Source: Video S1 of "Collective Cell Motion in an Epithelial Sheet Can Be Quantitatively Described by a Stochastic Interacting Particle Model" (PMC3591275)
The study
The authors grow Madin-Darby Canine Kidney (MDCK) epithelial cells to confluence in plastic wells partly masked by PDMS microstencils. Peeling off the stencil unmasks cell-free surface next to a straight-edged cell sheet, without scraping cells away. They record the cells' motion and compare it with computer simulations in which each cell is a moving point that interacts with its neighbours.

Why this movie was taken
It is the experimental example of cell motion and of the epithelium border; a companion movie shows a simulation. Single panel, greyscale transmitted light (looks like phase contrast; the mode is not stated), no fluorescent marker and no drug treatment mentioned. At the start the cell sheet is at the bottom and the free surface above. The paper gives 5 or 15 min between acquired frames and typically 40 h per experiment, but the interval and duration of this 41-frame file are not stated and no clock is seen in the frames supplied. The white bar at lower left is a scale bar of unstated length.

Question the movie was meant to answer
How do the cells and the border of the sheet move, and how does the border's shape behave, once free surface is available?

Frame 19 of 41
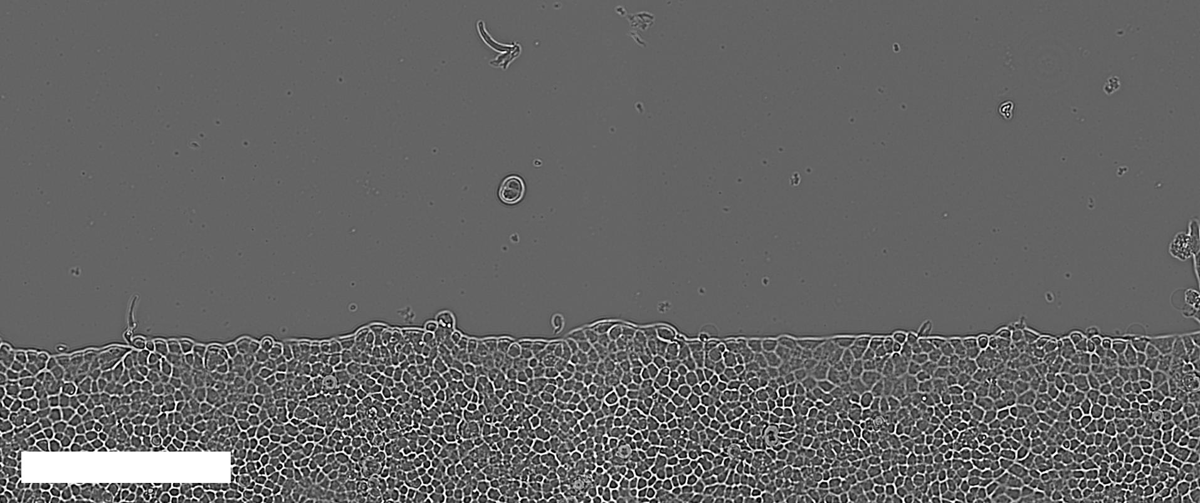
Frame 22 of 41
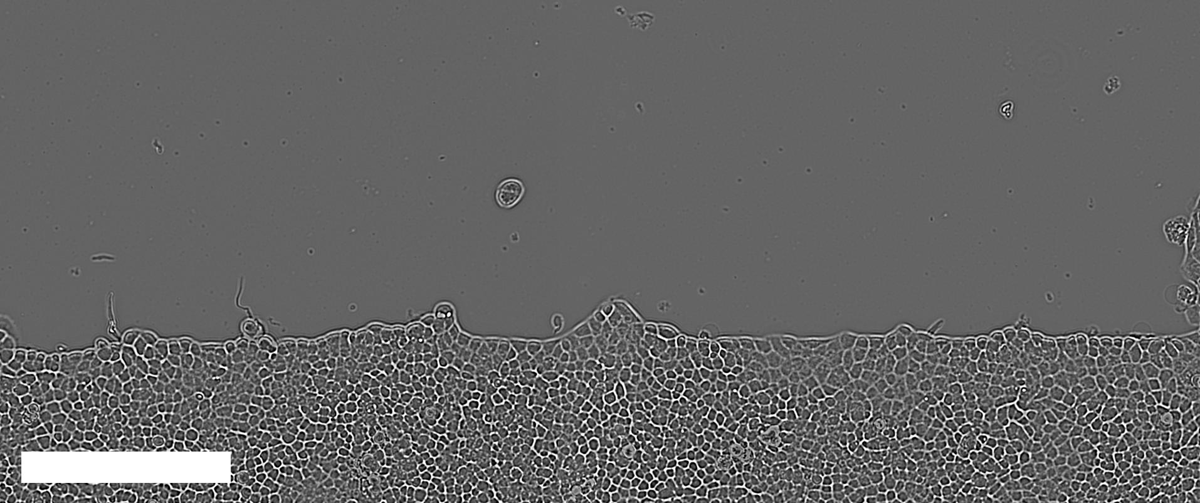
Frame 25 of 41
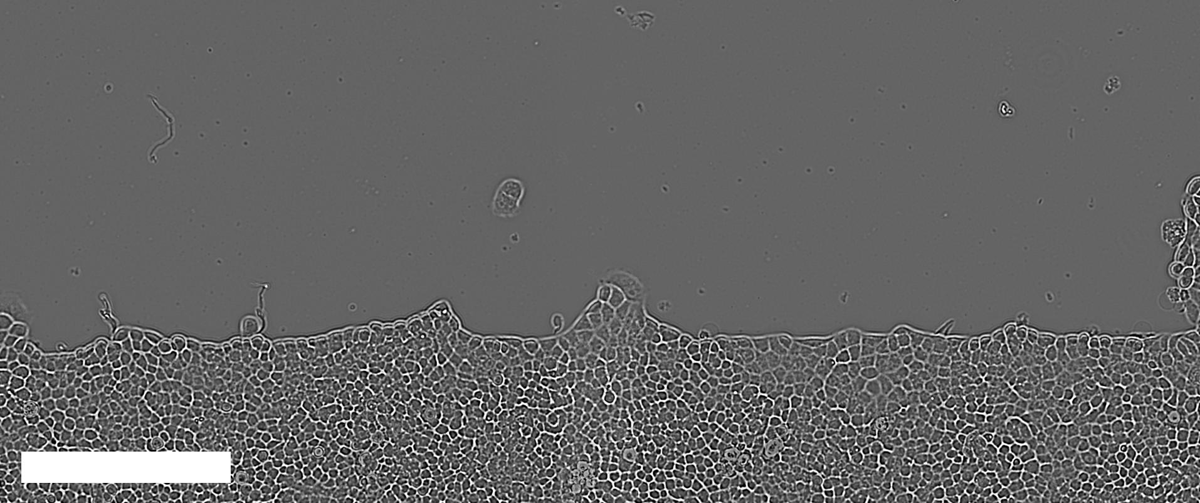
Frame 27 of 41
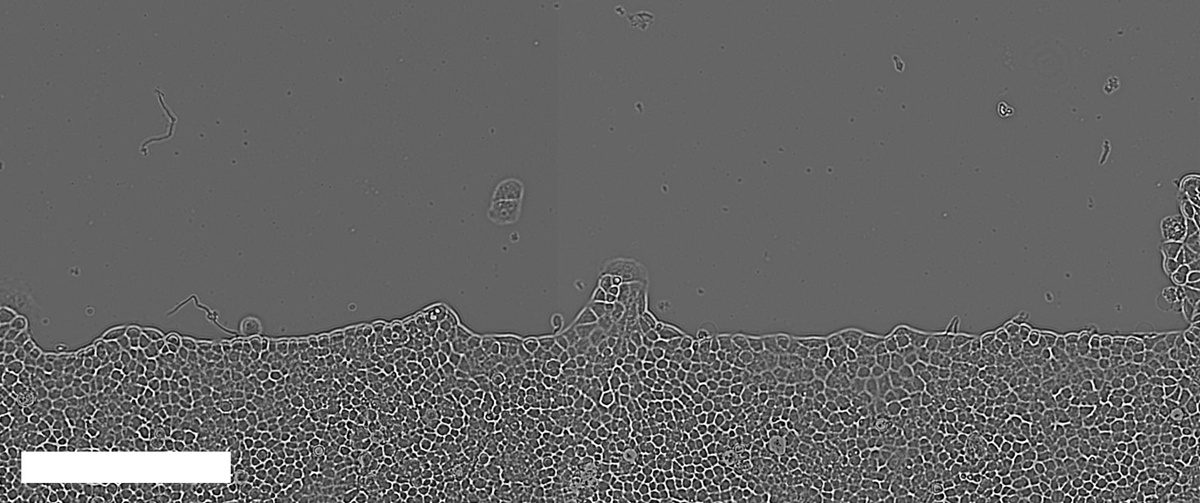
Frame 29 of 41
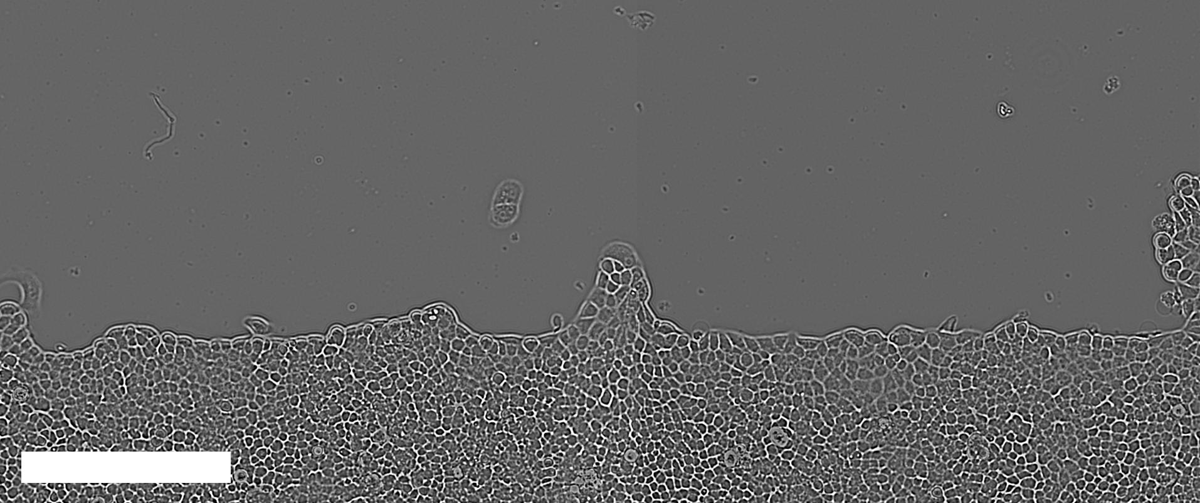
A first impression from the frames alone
Leaders and an unconnected isolated pair start spreading at about the same time. Seen: the near-end leader fans out at about 21-22 and the older finger's lamellipodium appears at 23-25. The isolated pair, compact and refractile since landing at about 8-9, puts out its first thin skirt by 25. The pair has no contact with the sheet, so junctional pull or release of crowding cannot trigger its spreading. Inference: a shared cue, such as slow conditioning of the formerly masked plastic (matrix deposition, protein adsorption) or a medium change, may help end the lag. Coincidence is possible with one pair, and the younger finger's leader appears only at 30-31.

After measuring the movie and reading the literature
Stray cell pair spreads near leaders, probably by chance
One stray pair of kidney cells flattened onto bare plastic close to the time two of five outgrowths of the cell sheet spread, but the other three came at least nine frames earlier or about six to ten frames later, so the match is probably a coincidence.

What could not be tested comes first. There is one isolated pair, one experimental movie and no manipulation of the plastic, so no cause can be established.

The observation itself holds. A small refractile body sits on free plastic at frame 8, is dumbbell-shaped at 9, and is held against a swaying fibre until 15. Once the fibre has gone it turns in place, which suggests weak anchorage (17). It loses contrast from about 21, shows a first skirt at 24-25 and is flat by 27-28, its area rising from about 1,030 to 1,840 pixels (7). A lamella fans out at the left end of the border at 21 (9) and another on the older finger at 23 (3). Nearby debris keeps its shape and place, so neither drift nor focus explains this (7, 19).

The proposed shared cue is not supported. Of five outgrowths, two start near the pair and three do not: a right-edge front is present by 12-14 (11), the younger finger's lamella comes at 30-31 (10) and a small one follows at about 34-36 (18, 36). Much of the border hardly moves (8). The older finger bulged before its lamella, so that lamella does not mark the end of a lag (36). Random timing puts the pair and two leaders in five consecutive frames in about 22-46% of draws, and an exact match, if the pair's onset is read at 21 or 23, in 12-16% (41). Chance is therefore enough, though a weak link is not excluded. The right-edge front's origin is off-screen, and onsets were read by eye.

The source paper also gives no sign of a shared clock. Figure S9 counts 13-15 new leaders in each of the first four 5-h bins (22), and Text S1 builds the slow early advance from that steady rate (23). Figure 4C and E show this same pair without comment (29). Figures 1, 3, S6, S7 and S8 add no timing (21, 40, 42-44). Other MDCK work ties each leader to raised stress in cells behind it (37).

One anecdote remains. First spreading took at least 16 frames, while after re-rounding at 30-32, probably mitosis, the group was spread again in 4-5 frames (2, 7). Self-conditioning would fit, as MDCK cells spread more at early times on conditioned substrate (38), the nearest published result. Retained mitotic attachments and the fibre fit equally well.

Verdict: observation confirmed; common cue not supported; coincidence most likely (about 75%). Timing many single cells and leaders on fresh, aged and cell-conditioned surfaces in the same wells would decide.

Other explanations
(1) Global cue (medium change, protein adsorption) ending a shared lag: about 8%. For: three events in 21-25. Against: 3 of 5 outgrowths elsewhere in time; much of the border never responds; S9 steady from the first bin (22). No medium change in the passages read (6, 13, 28). 
(2) Self-conditioning by each cell of its own patch, without a shared clock: about 15% as the main cause of the pair's delay plus some role at the border; as a contributor to the pair's delay alone it is compatible with coincidence and cannot be ranked here. For: first spreading >=16 frames, re-spreading 4-5 (7); conditioned substrate increases early MDCK spreading (38). Against: retained mitotic attachments and the fibre explain both equally well; n = 1. 
(3) Signal between leaders and pair: about 2%; the earlier right front did not set the pair off. 
(4) Focus or display artefact: <1% (7, 19).

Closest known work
Nearest: PMC8257581 (opened, 35, 38): MDCK cells leave long-lived footprints, and early spreading and speed are larger on conditioned substrate. Same: self-made conditioning aids isolated MDCK cells. Differs: fibronectin-printed surface, no sheet, no leaders. 
PMC6110746 (opened, 30, 37): MDCK leaders emerge after 30-45 min and again after about 3 h, preceded by raised follower stress; local mechanical cue. Differs: fibronectin coating, much shorter lag, no isolated cells. 
PMC6369430 (opened, 33): spreading onset of isolated 3T3 and endothelial cells is stochastic with a lag. Differs: cell types, no sheet. 
PMC3591275 (source, opened): steady leader rate. 
PMC4831833 (abstract only, 14): edge speed depends on confinement shape. 
Left as new: only a single anecdote, a slow first spread and faster re-spread of one pair on unmasked plastic. No paper comparing the two timings was found in ten searches (14, 15, 16, 24, 25, 26, 31, 32, 34, 39).

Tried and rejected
Synchrony across outgrowths: 2 of 5 near the pair, 3 of 5 not. Chance tests (17, 41): none significant, but the strictest readings (exact match 12-16%) lean towards the first reader and are reported. Splice, drift, focus: none explains it. Replicates: objects at upper right are static debris; a cell-like ring at 34 is gone by 38; a rounded body at 39-41 comes too late (2, 19). Automatic border tips catch debris and lose the thin left lamella, so onsets were read by eye, unblinded, about +/-1 frame (8, 36). The older-finger lamella postdates its bulge, so a different onset definition moves it to 13-18, further from the pair. Frame interval undocumented (about 1 h inferred from 41 frames and a typical 40 h run); not used for the verdict.

